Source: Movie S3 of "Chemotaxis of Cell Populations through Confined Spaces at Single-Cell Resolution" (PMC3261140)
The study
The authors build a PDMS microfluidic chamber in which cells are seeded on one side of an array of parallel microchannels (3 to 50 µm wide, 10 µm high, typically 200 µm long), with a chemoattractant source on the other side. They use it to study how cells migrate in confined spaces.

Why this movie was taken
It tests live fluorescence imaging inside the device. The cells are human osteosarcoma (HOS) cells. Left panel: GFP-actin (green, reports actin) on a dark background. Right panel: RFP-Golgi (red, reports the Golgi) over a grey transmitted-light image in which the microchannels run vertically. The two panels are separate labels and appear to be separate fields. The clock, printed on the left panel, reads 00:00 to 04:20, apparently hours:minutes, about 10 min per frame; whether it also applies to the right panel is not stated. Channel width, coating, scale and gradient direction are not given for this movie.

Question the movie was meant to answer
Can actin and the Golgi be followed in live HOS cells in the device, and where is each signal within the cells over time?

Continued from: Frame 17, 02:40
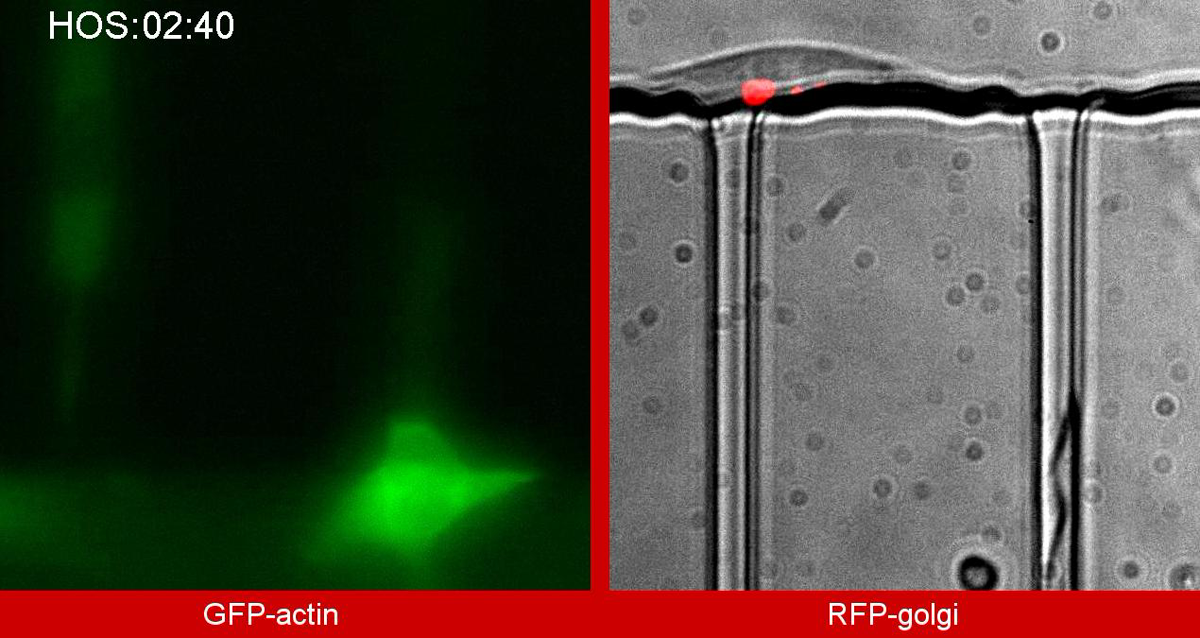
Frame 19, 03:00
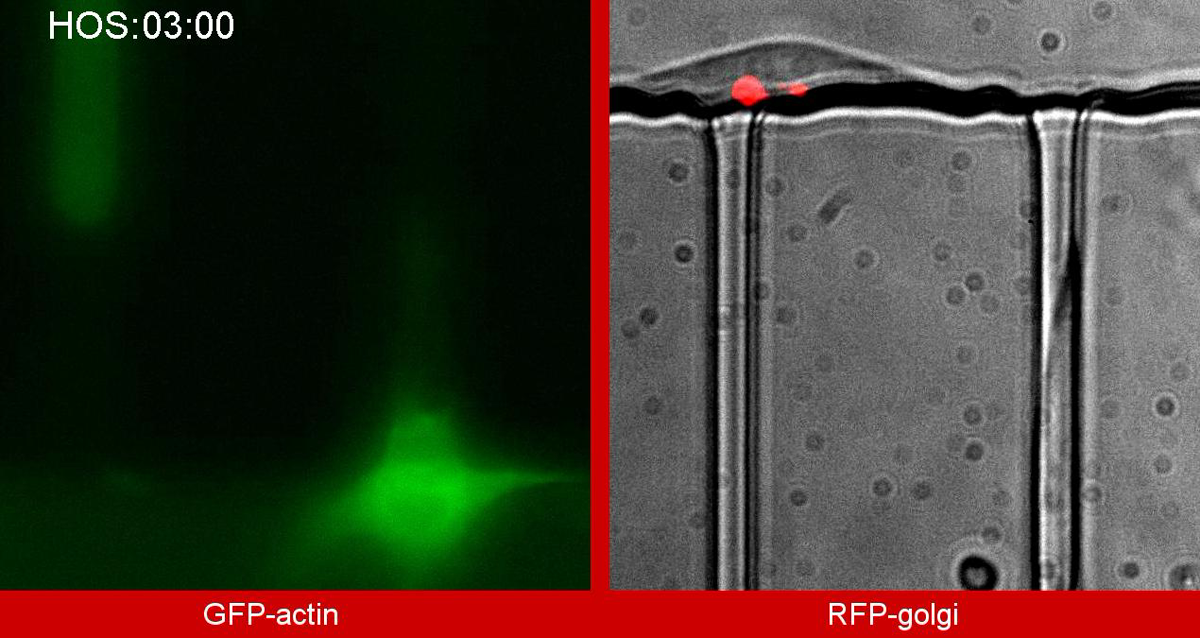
The dim GFP-actin cell has released its tail, and its rear is now well inside the channel. The tail shortens to a taper by 02:50, then is absorbed into a broad, rounded rear that lies deeper at 03:00. Probably rear adhesions let go and myosin contraction pulled the cortex in; the brighter rear fits gathered cytoplasm or actin, although focus could contribute.

The bright cell keeps its stub and the dim strand deeper in the channel while its sideways arm thins and lengthens along the barrier. Its body stays put, so the arm is extending without yet pulling the cell. A round, duller spot in the body outside the mouth is probably the nucleus, which has not entered.

The RFP-Golgi cell pauses, its outline nearly unchanged. Its Golgi specks gather into one larger cluster behind the rounded main mass, so they were not simply being shed, and probably belong to a regathering ribbon.

In the vacated channel, the other cell advances steadily, tip along one wall. Its scalloped edge becomes one oblique front, and its body fills the channel behind. No Golgi signal is visible there: it may be unlabelled, or its Golgi lies out of view.

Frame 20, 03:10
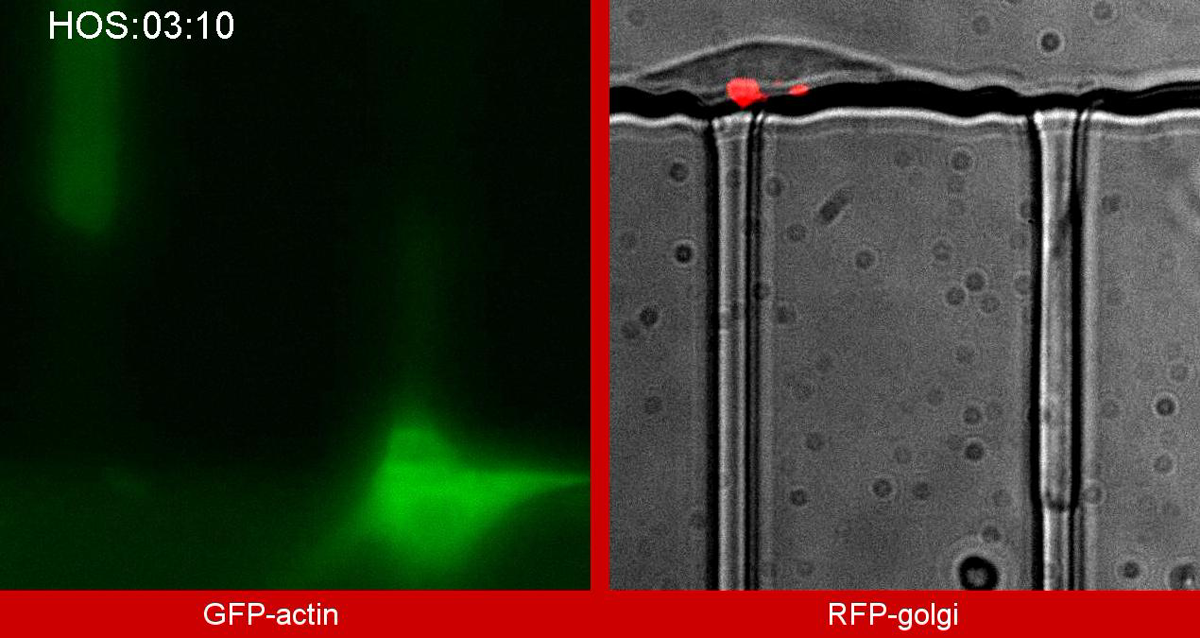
The bright GFP-actin cell is now moving along its sideways arm, which at 03:00 was extending without pulling the body. The arm runs to the edge of view and its base thickens, while the body shifts toward it and the opposite flank draws in, leaving a triangle. Probably adhesions under the arm now hold well enough for myosin contraction to haul the body forward. The duller spot, probably the nucleus, shifts with the body. The stub shortens slightly but still anchors one corner in the channel mouth.

The dim GFP-actin cell's rear stays put, so its advance has paused.

In the vacated channel, the other cell's oblique front keeps advancing along one wall by about one channel width, though its slanted edge is fainter. A curved edge spanning the channel appears deeper. This is probably its rear coming into view behind the advancing front, so the whole cell now fits in the field.

The RFP-Golgi cell remains stalled. Its main Golgi mass becomes angular and grows a short tail toward the rear cluster, with a speck between them, supporting a thinly connected ribbon.

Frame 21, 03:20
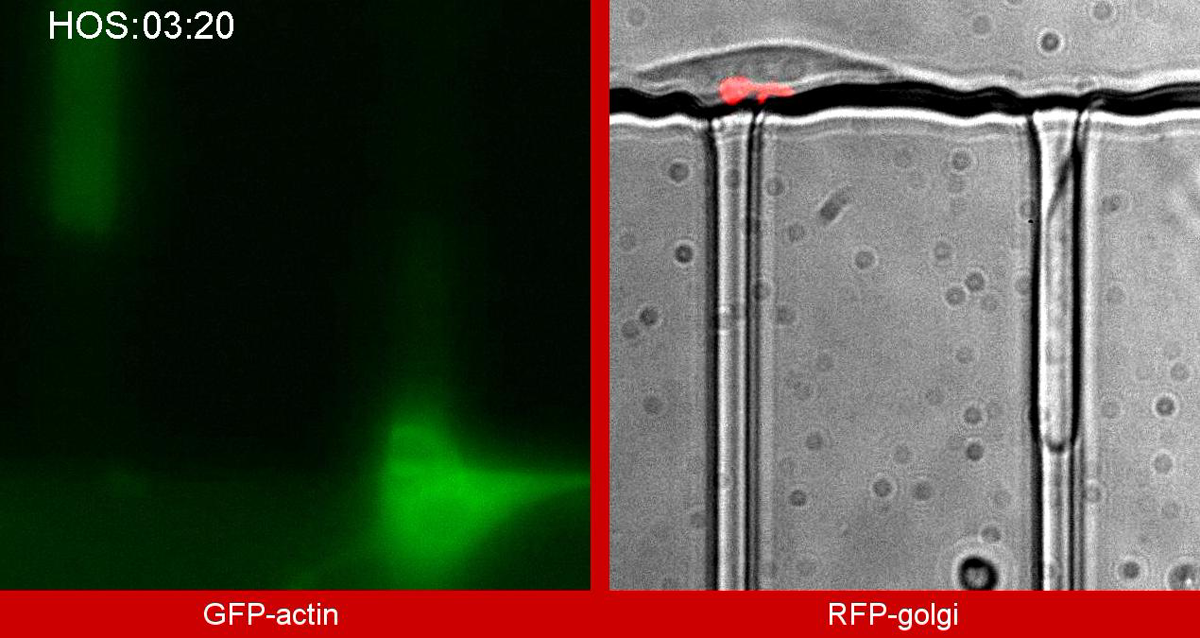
The other cell in the vacated channel is clearly moving as one unit toward the mouth. Its rounded rear has advanced by more than a channel width since 03:10, and its oblique front has moved on to lie close to the mouth, farthest forward along one wall. Front and rear advancing together settles that the curved edge was its rear. The rear spans the channel like a plug, which fits a contracting cortex pushing cytoplasm forward, though adhesion-based pulling could do the same.

The RFP-Golgi cell still stalls, but its main Golgi mass and rear cluster are now joined in one lobed ribbon as the cluster moves forward, strengthening the case for regathering.

The bright GFP-actin cell keeps its arm and channel stub while its trailing flank draws in further. A faint strand stretches behind it, possibly a retraction fibre. The dim cell's rear remains still.

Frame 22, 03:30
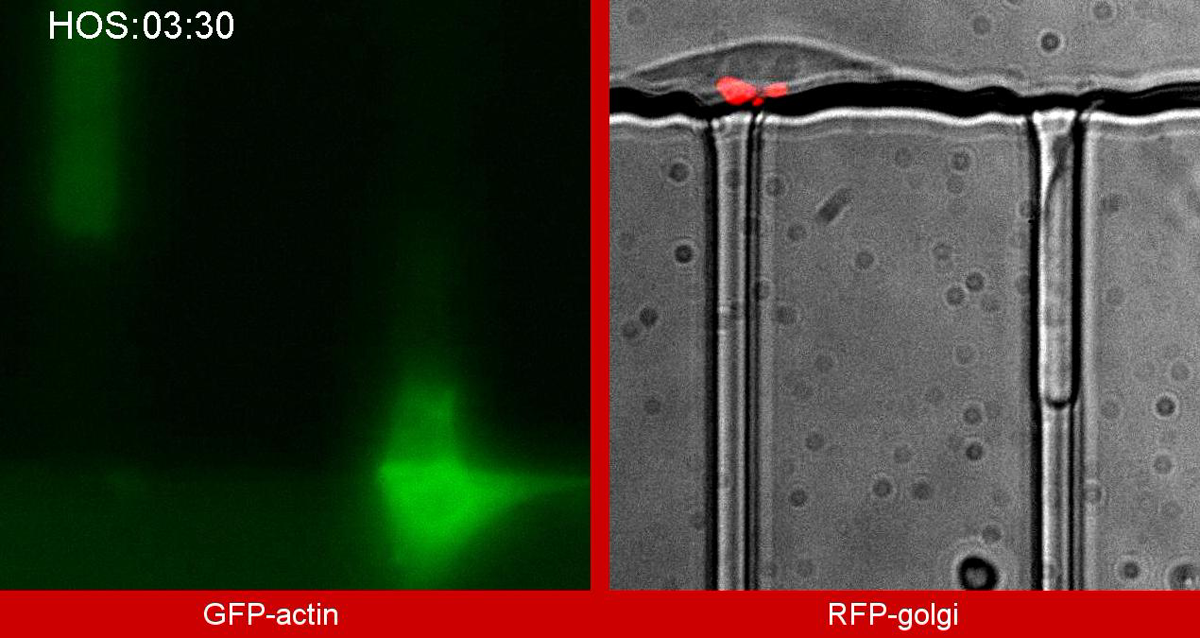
The bright GFP-actin cell is putting actin and membrane back into the channel, where its stub and a dim deeper strand had remained. The stub at the mouth lengthens and fills out from a slanted wedge into a broad, blunt column, while the sideways arm thins and dims. The body stays at the mouth and draws in its trailing side, and the faint strand behind the body is no longer visible. Two fronts are probably competing for shared actin, membrane and contractile pull, so the sideways move at 03:10 was not a lasting commitment.

In the vacated channel, the other cell's rear advances by roughly another channel width. The base of its oblique front barely moves, but a dark lobe now reaches the mouth. The cell is therefore shortening overall, its rear catching up as the front probes the exit.

The RFP-Golgi cell remains stalled. Its main Golgi mass and rear cluster separate again with a speck between them, so the joining at 03:20 was temporary; a thin or out-of-focus link may persist. The dim cell's rear is still paused.

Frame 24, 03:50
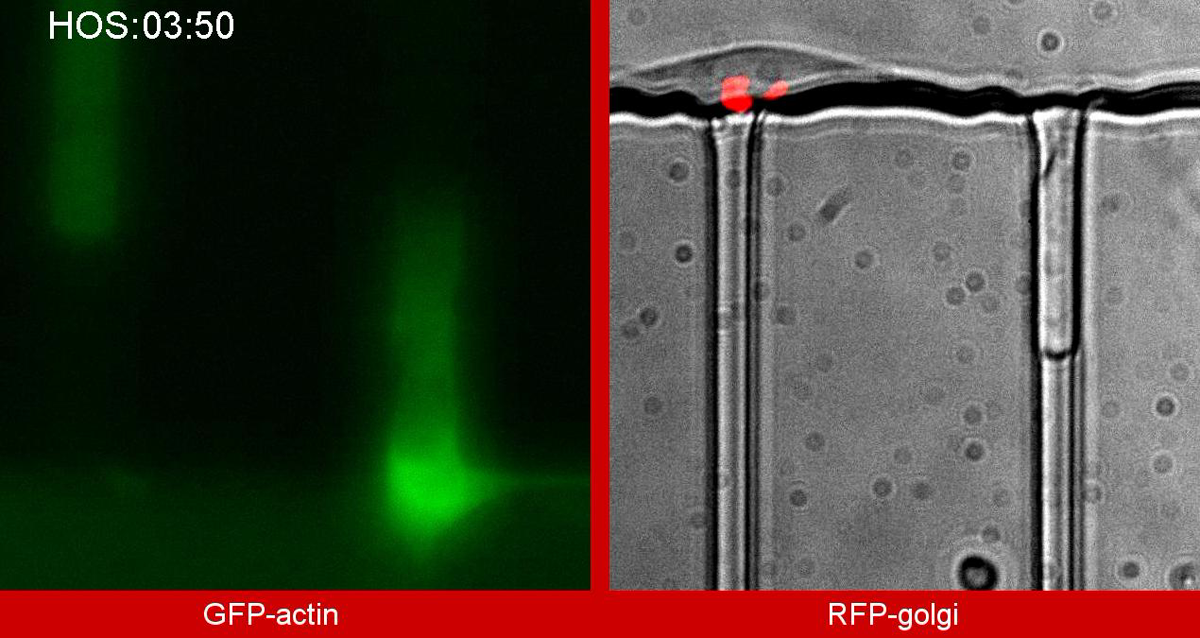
The bright GFP-actin cell has resolved the competition between its two fronts in favour of the channel. By 03:40 its blunt column had become a wedge led along one wall, while the body rounded up and actin concentrated at the opposite corner of the mouth. In the next step the protrusion lengthened again, to about twice its 03:30 length, and filled the channel width. The body outside is now smaller, its bright mass is drawn into the mouth, and the sideways arm is only a thread. Actin assembly probably pushes the front, while contraction of the body squeezes cytoplasm in behind it; the arm, losing material, may now act mainly as a tether. Entry is still incomplete. The dim cell's rear stays paused.

In the vacated channel, the other cell's rear keeps advancing, but at about half its earlier pace. The base of its oblique front now slides toward the mouth, shortening the slanted edge as the body fills the channel behind it.

The RFP-Golgi cell remains stalled. Its main Golgi mass becomes compact and lobed and the speck disappears, probably absorbed, but the rear cluster stays separate.

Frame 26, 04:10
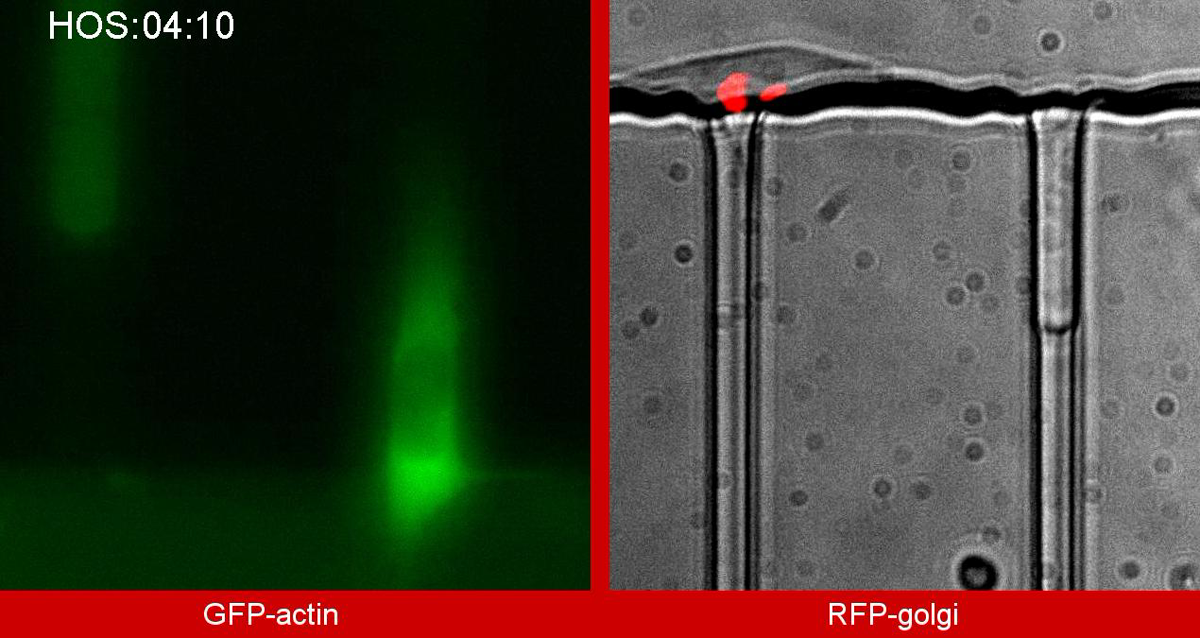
The bright GFP-actin cell is now pulling its body into the channel, where before it had mainly sent a protrusion. Actin signal just inside the mouth strengthens by 04:00, and the body outside shrinks to a slanted tail on one side while the sideways arm fades to a faint thread. From 04:00 a dimmer, domed zone fills the channel behind an arched actin-rich edge, and by 04:10 that edge has moved deeper, with a taper of signal beyond. This zone is probably the nucleus, which excludes most cytoplasmic actin, squeezing in under an actin cap; the dull spot seen earlier in the body outside is gone, which fits. Without a nuclear label, a cell fold or focus shift remains possible. The bright band at the mouth fits contraction behind it. The dim cell's rear remains paused.

In the vacated channel, the other cell's rear creeps less than a channel width in 20 minutes, so its slowdown persists. Its oblique front mark slides up to the mouth by 04:00 and is gone by 04:10, so its front has probably reached the opening, but no clear exit is visible.

The RFP-Golgi cell remains stalled. Its main Golgi mass and rear cluster change little and stay separate, with no net travel.

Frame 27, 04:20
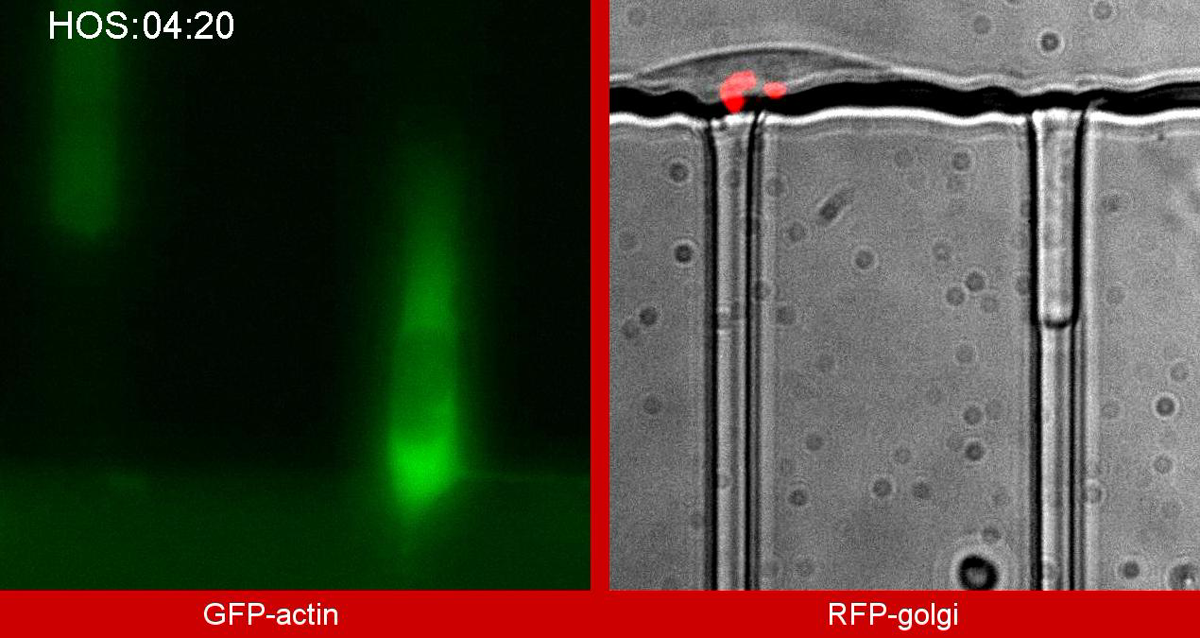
The bright GFP-actin cell keeps hauling itself into the channel as one unit. The dim zone and the actin-rich band behind it both advance, while the tail outside shrinks to a short point at the mouth. Because the zone moves deeper with sharper ends, it is more likely the nucleus than a passing fold or focus shift, though a nuclear label would be needed to prove it. Myosin contraction in the rear band probably pushes the nucleus forward, perhaps helped by pulling from the front. The side arm persists as a faint thread, and entry is nearly but not fully complete. The dim cell's rear stays paused.

The RFP-Golgi cell remains stalled. Its main Golgi mass sends a lobe toward the rear cluster, which rounds up but stays separate, so the ribbon still remodels without clear repolarisation. In the vacated channel, the other cell's rear creeps slightly closer to the mouth.

Both labels thus remain trackable to the end, though blur hides individual actin filaments.

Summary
HOS cells move by extending actin-based fronts, gripping the walls and drawing up the body and rear, probably by myosin contraction. Channels restrict this cycle to one line; outside, cells can turn.

The RFP-Golgi cell left its channel between 00:00 and about 01:10. It first spread along the barrier to one side (00:20), then reversed by 00:50, crawled across the neighbouring mouth by 02:10 and stalled from about 03:00. Its Golgi travelled with the body, moving from near mid-cell to modestly ahead of it. A second cell, with no visible Golgi signal, advanced up the vacated channel, then slowed as its front reached the mouth.

The dim GFP-actin cell sent a protrusion into a channel at 00:20 that reached beyond view by 01:00, brought its body in from about 01:40 and released its tail by 03:00; its rear then stayed almost still. The bright cell waited outside, extended into a channel at 02:10, withdrew most of that protrusion by 02:30 but kept a stub and a dim strand, tried a sideways arm, then refilled the channel from 03:30. By 04:20 nearly all of it was inside.

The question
The movie answers partly. Both labels can be followed in live cells in the device to 04:20, but in separate cells and apparently separate fields, so actin and Golgi cannot be related within one cell. GFP-actin fills bodies and protrusions, with stronger signal at the barrier (01:10), along an oblique line inside a protrusion (02:10) and in a rear band (04:20). Saturation, blur and unassembled actin hide individual filaments. RFP-Golgi is one compact cluster near mid-length inside the channel (00:00), near mid-cell outside it (01:10), then slightly forward (02:10). It is a joined, lobed ribbon at 03:20 and two clusters at 04:20.

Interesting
1. The bright cell shifts its signal between a channel front and a sideways arm (02:10 to 03:50), leaving a thin strand in the channel throughout. The fronts may compete for actin, membrane or tension, and the strand may have kept a foothold for the return. The shift is clear; the cause is uncertain. Cutting the arm or the strand with a laser, or locally activating Rac, could test whether losing one front strengthens the other.

2. A dim zone advances into the channel ahead of a bright actin band (04:00 to 04:20). It is probably the nucleus: a dull spot in the body outside disappears before it, and the dim cell shows a similar zone ahead of its bright rear (02:20 to 02:50). In other cancer cells, tighter channels are reported to add pushing from the rear to pulling from the front (PMC11338266). I am moderately sure of the zone's identity, less of the force here. A nuclear label with myosin imaging, then blebbistatin or laser cutting of the band, would test this.

3. The Golgi stays compact in the channel but repeatedly separates and rejoins outside, mainly from 02:00 to 03:30; during the later stall it stays in two clusters. Cells may be remodelling their Golgi while repolarising, or thin links may leave focus; Golgi compactness also varies with the cell cycle in other human cells (PMC7290758). I am fairly sure of the shape changes, unsure of true separation. Z-stacks, photobleaching across the gap and centrosome labelling in many cells would help.

